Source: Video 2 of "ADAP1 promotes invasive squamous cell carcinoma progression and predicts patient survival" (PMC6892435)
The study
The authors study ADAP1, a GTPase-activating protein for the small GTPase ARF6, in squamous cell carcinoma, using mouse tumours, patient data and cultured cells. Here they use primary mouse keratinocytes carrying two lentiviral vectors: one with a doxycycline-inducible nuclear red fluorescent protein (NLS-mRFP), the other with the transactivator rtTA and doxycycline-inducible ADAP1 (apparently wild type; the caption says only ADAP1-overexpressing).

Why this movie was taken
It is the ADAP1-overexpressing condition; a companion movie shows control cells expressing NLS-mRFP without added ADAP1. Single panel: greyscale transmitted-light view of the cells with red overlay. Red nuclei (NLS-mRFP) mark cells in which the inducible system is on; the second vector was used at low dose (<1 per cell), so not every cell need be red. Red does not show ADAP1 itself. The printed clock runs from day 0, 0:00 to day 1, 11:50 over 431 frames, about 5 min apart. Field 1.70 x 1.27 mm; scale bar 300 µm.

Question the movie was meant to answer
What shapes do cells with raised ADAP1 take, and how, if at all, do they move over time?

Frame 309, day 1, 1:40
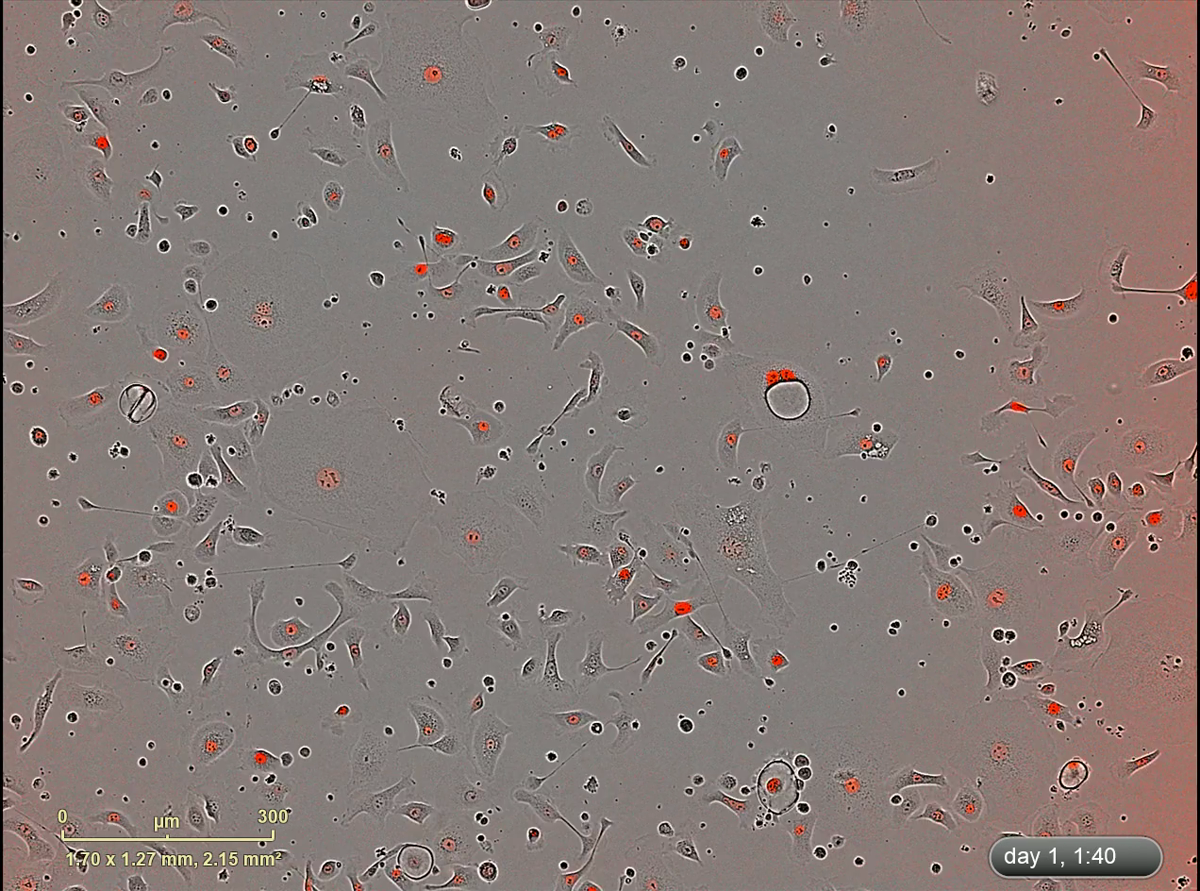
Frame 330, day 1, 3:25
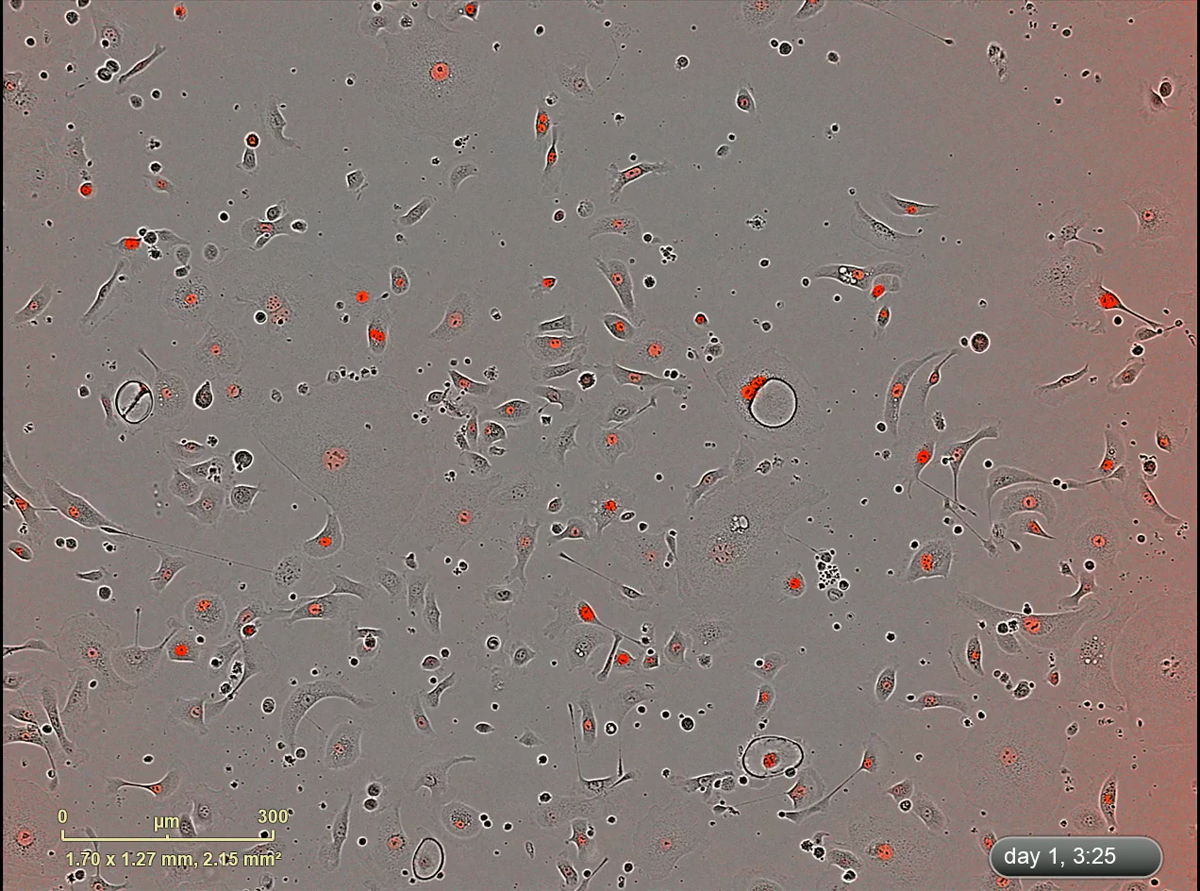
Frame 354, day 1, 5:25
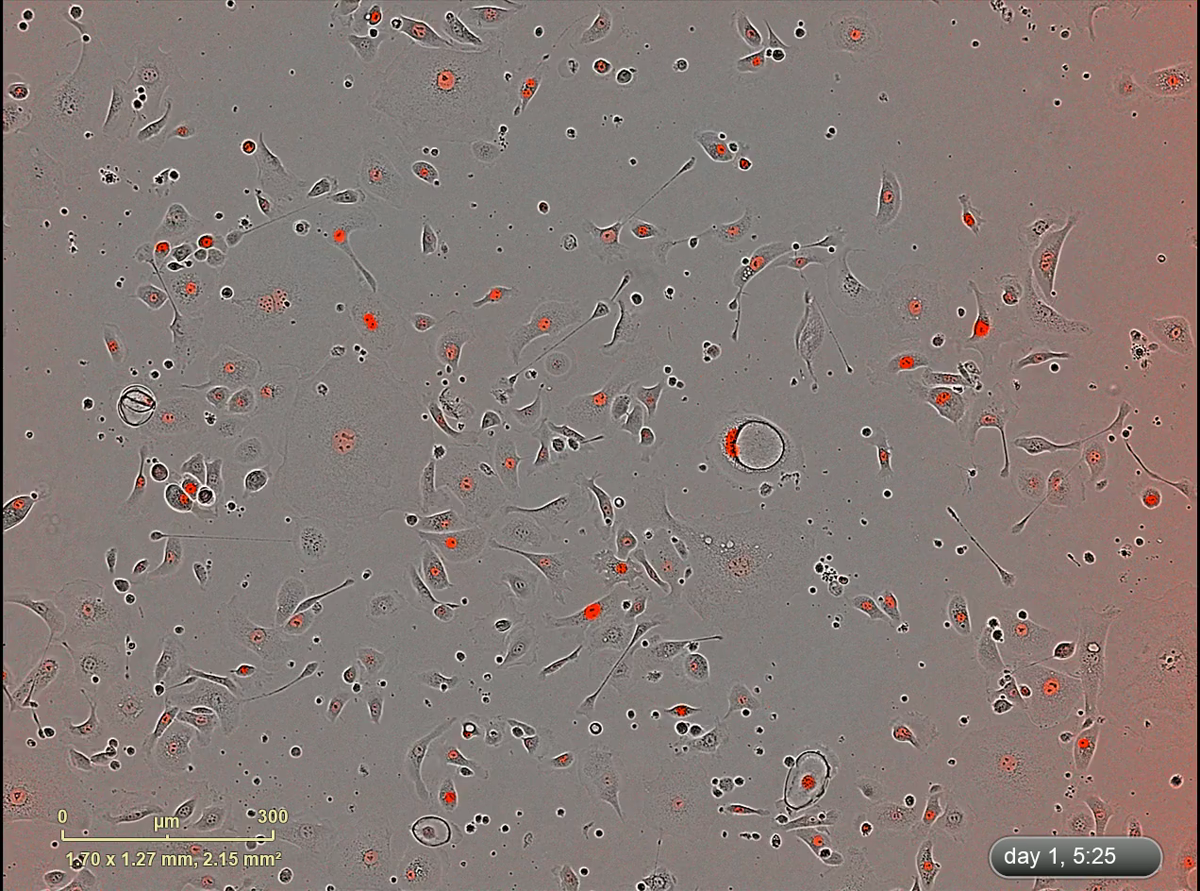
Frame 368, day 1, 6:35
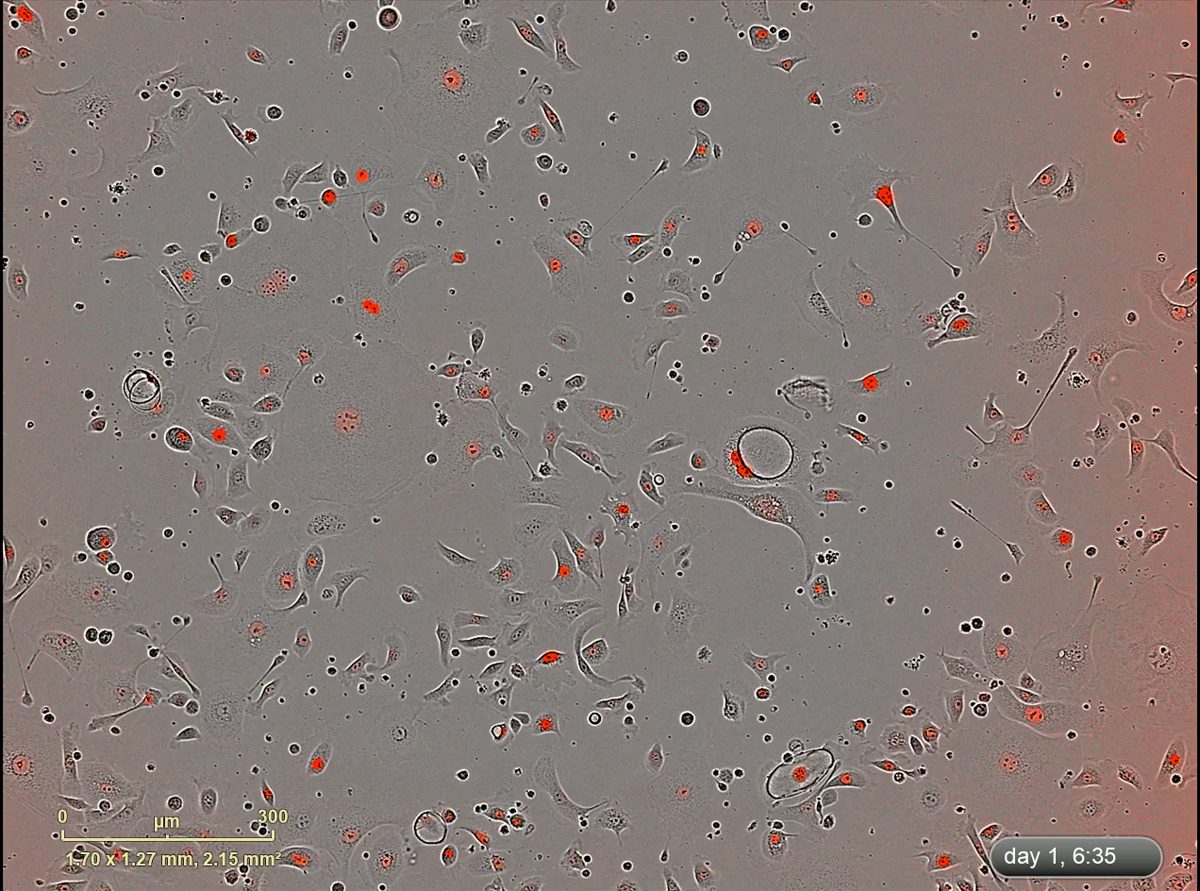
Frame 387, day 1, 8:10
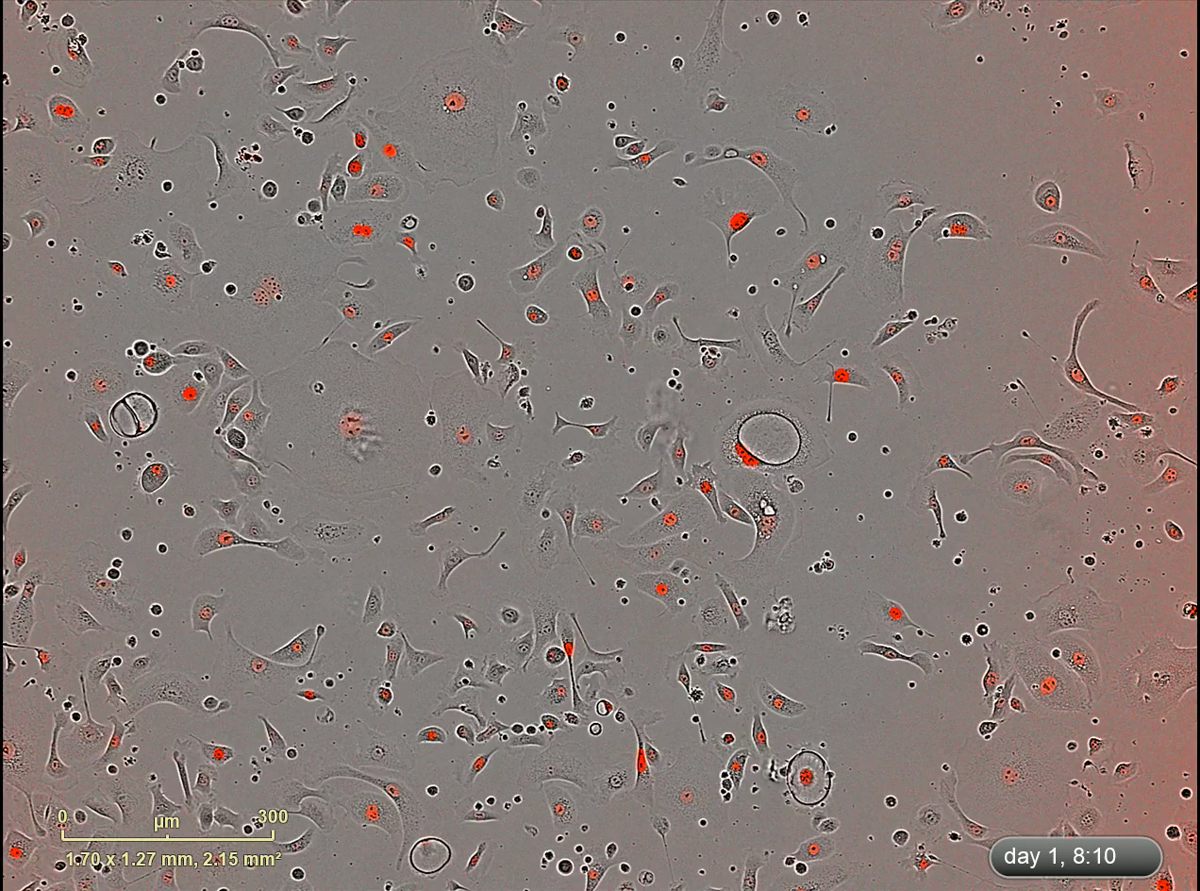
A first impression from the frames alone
Probable uptake of a whole vesicle-filled cell by a huge keratinocyte. A granular cell crawls onto the huge cell's lamella and loses its outline at about 1:20. Its vesicles remain by the host nucleus, travel with it and coalesce, and no cell emerges in over 10 h. Inference: engulfment of a dying or living neighbour, or cell fusion. Keratinocytes can phagocytose and ARF6 participates in phagocytosis, but an epithelial cell taking up a whole crawling cell would be notable. Fusion could also offer one route to the giant cells in this culture.

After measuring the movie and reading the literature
The "swallowed cell" was the cell's own lobe
What looked like a giant skin cell swallowing a whole neighbour is better read as that cell taking back a piece of itself: over the preceding four hours the piece, with no visible nucleus, had been stretched away on a thin thread, where it filled with vesicles and rounded up like a separate cell before merging again.

First, what could not be tested: there is no DNA, membrane or cytosol label, so cytoplasmic continuity, membrane fusion and absence of DNA are not shown. The claim rests on 2 clear events and 1 possible, all in 1 cell.

The first reader saw a granular cell crawl onto a huge flat keratinocyte, lose its outline and leave its vesicles inside. The merging is real. The body touches the host at frames 302-303, has no outline by 305-306, and its granules come to lie 43 µm from the host nucleus by frame 310. Nothing is seen to leave in any frame to the end.

The reading changes when the body is followed backwards from frame 295, where the first reader began. At frames 258-263 its place is taken by the upper-right lamella of the same huge cell. That lamella is drawn into an arm, swells at its end, and its neck thins to a thread by 275-280, with the lobe 237 µm from the host nucleus at frame 276. The lobe then shortens, rounds and fills with granules, so by 290 it looks like a cell. It shows no nuclear outline and no red above background, while the host nucleus is clearly red. It then returns and merges.

Whether the thread stayed whole is open. A ridge test follows it at 279-287 with gaps of 6-23 µm and fails from 290. A straight-line test finds a line from the host edge aimed at the lobe's side in 14 of 15 frames at 286-301. So a link probably lasted, but a cut cannot be excluded.

The same cell repeats this below: a lower lobe without red signal is pulled off on a thread and merges at 293-294. A small knob may do so at 243-257.

The later vacuoles need no swallowed cell: 1 giant control cell forms granule clusters near its edge with no cell seen entering. Macropinocytosis is inference. Engulfment, fusion of two cells and overlap are disfavoured by the body's origin and by the single host nucleus.

The paper reports long protrusions; Fig 2C shows threads with end swellings but, being fixed, no return. Tearing of large cells into fragments is known (PMC2645504); what is left as new is the return of the part. Control V1 was only sampled, so no link to ADAP1 is claimed. A cytosolic dye, with photobleaching of the lobe, would decide between tether and re-fusion.

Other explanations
(1) Engulfment of a whole dying or living neighbour (first reader), about 5%. For: outline loss, then vacuoles beside the host nucleus. Against: the body comes from the host, has no visible nucleus, and no phagosome ring is seen.
(2) Fusion of two separate cells, about 3%. For: seamless merging, granules mixing. Against: same origin; no second nucleus up to frame 431.
(3) Overlap only, the small body on or under the lamella, about 3%. Against: no outline from 306, granules join the perinuclear vesicles by 310-314, nothing leaves.
(4) Imaging artefact, about 1%: no duplicates; jitter cannot produce it.
Sub-case of the 88%: complete severing into an independent cytoplast, then self-fusion, about 15-20%. For: gaps in the thread trace and an edge of its own at 284-303. Against: a line aimed at the lobe's side is detected in 14 of 15 frames at 286-301.

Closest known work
Nearest opened: PMC2645504, a model of locomotion and cytofission that reviews large multinucleate cells torn into fragments by several leading edges and cites moving keratocyte fragments. Same: one large cell pulled apart by opposing edges. Differs: Dictyostelium and theory; passages read do not describe the part returning. Left as new: return of the lobe, 2 clear events in 1 keratinocyte.
PMC6695441 (opened): non-professional phagocytosis in 21 normal tissue cell lines, scored by a round engulfed cell with intact nucleus and crescent-shaped host nucleus. Engulfment would thus be ordinary in kind, but no such nucleated body is seen here.
PMC5206284 (abstract only), lamellipodial fragments, and PMC12341899 (abstract only), locomotion of enucleated cells: nucleus-free parts can crawl; no recapture in the abstracts.
From memory, not found by search: fusion of a cell's own membranes on self-contact. A lead only.

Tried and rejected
Rejected the left vacuolated cell and lower ringed cell as the site. Rejected later vacuoles as proof of digestion. Drift and duplicate check negative. Ridge-path test of the thread failed from frame 290; a line test made for faint lines succeeded in 14 of 15 frames but not at 301. Red signal alone is weak evidence, since unlabelled cells exist. An oval patch inside another giant cell (296-316) was unclear and not counted. The upper knob (243-257) shrinks to a dark ball and disappears; counted only as possible. Nine literature searches on fragments, self-fusion and recapture found no recapture, but cover only titles and abstracts.

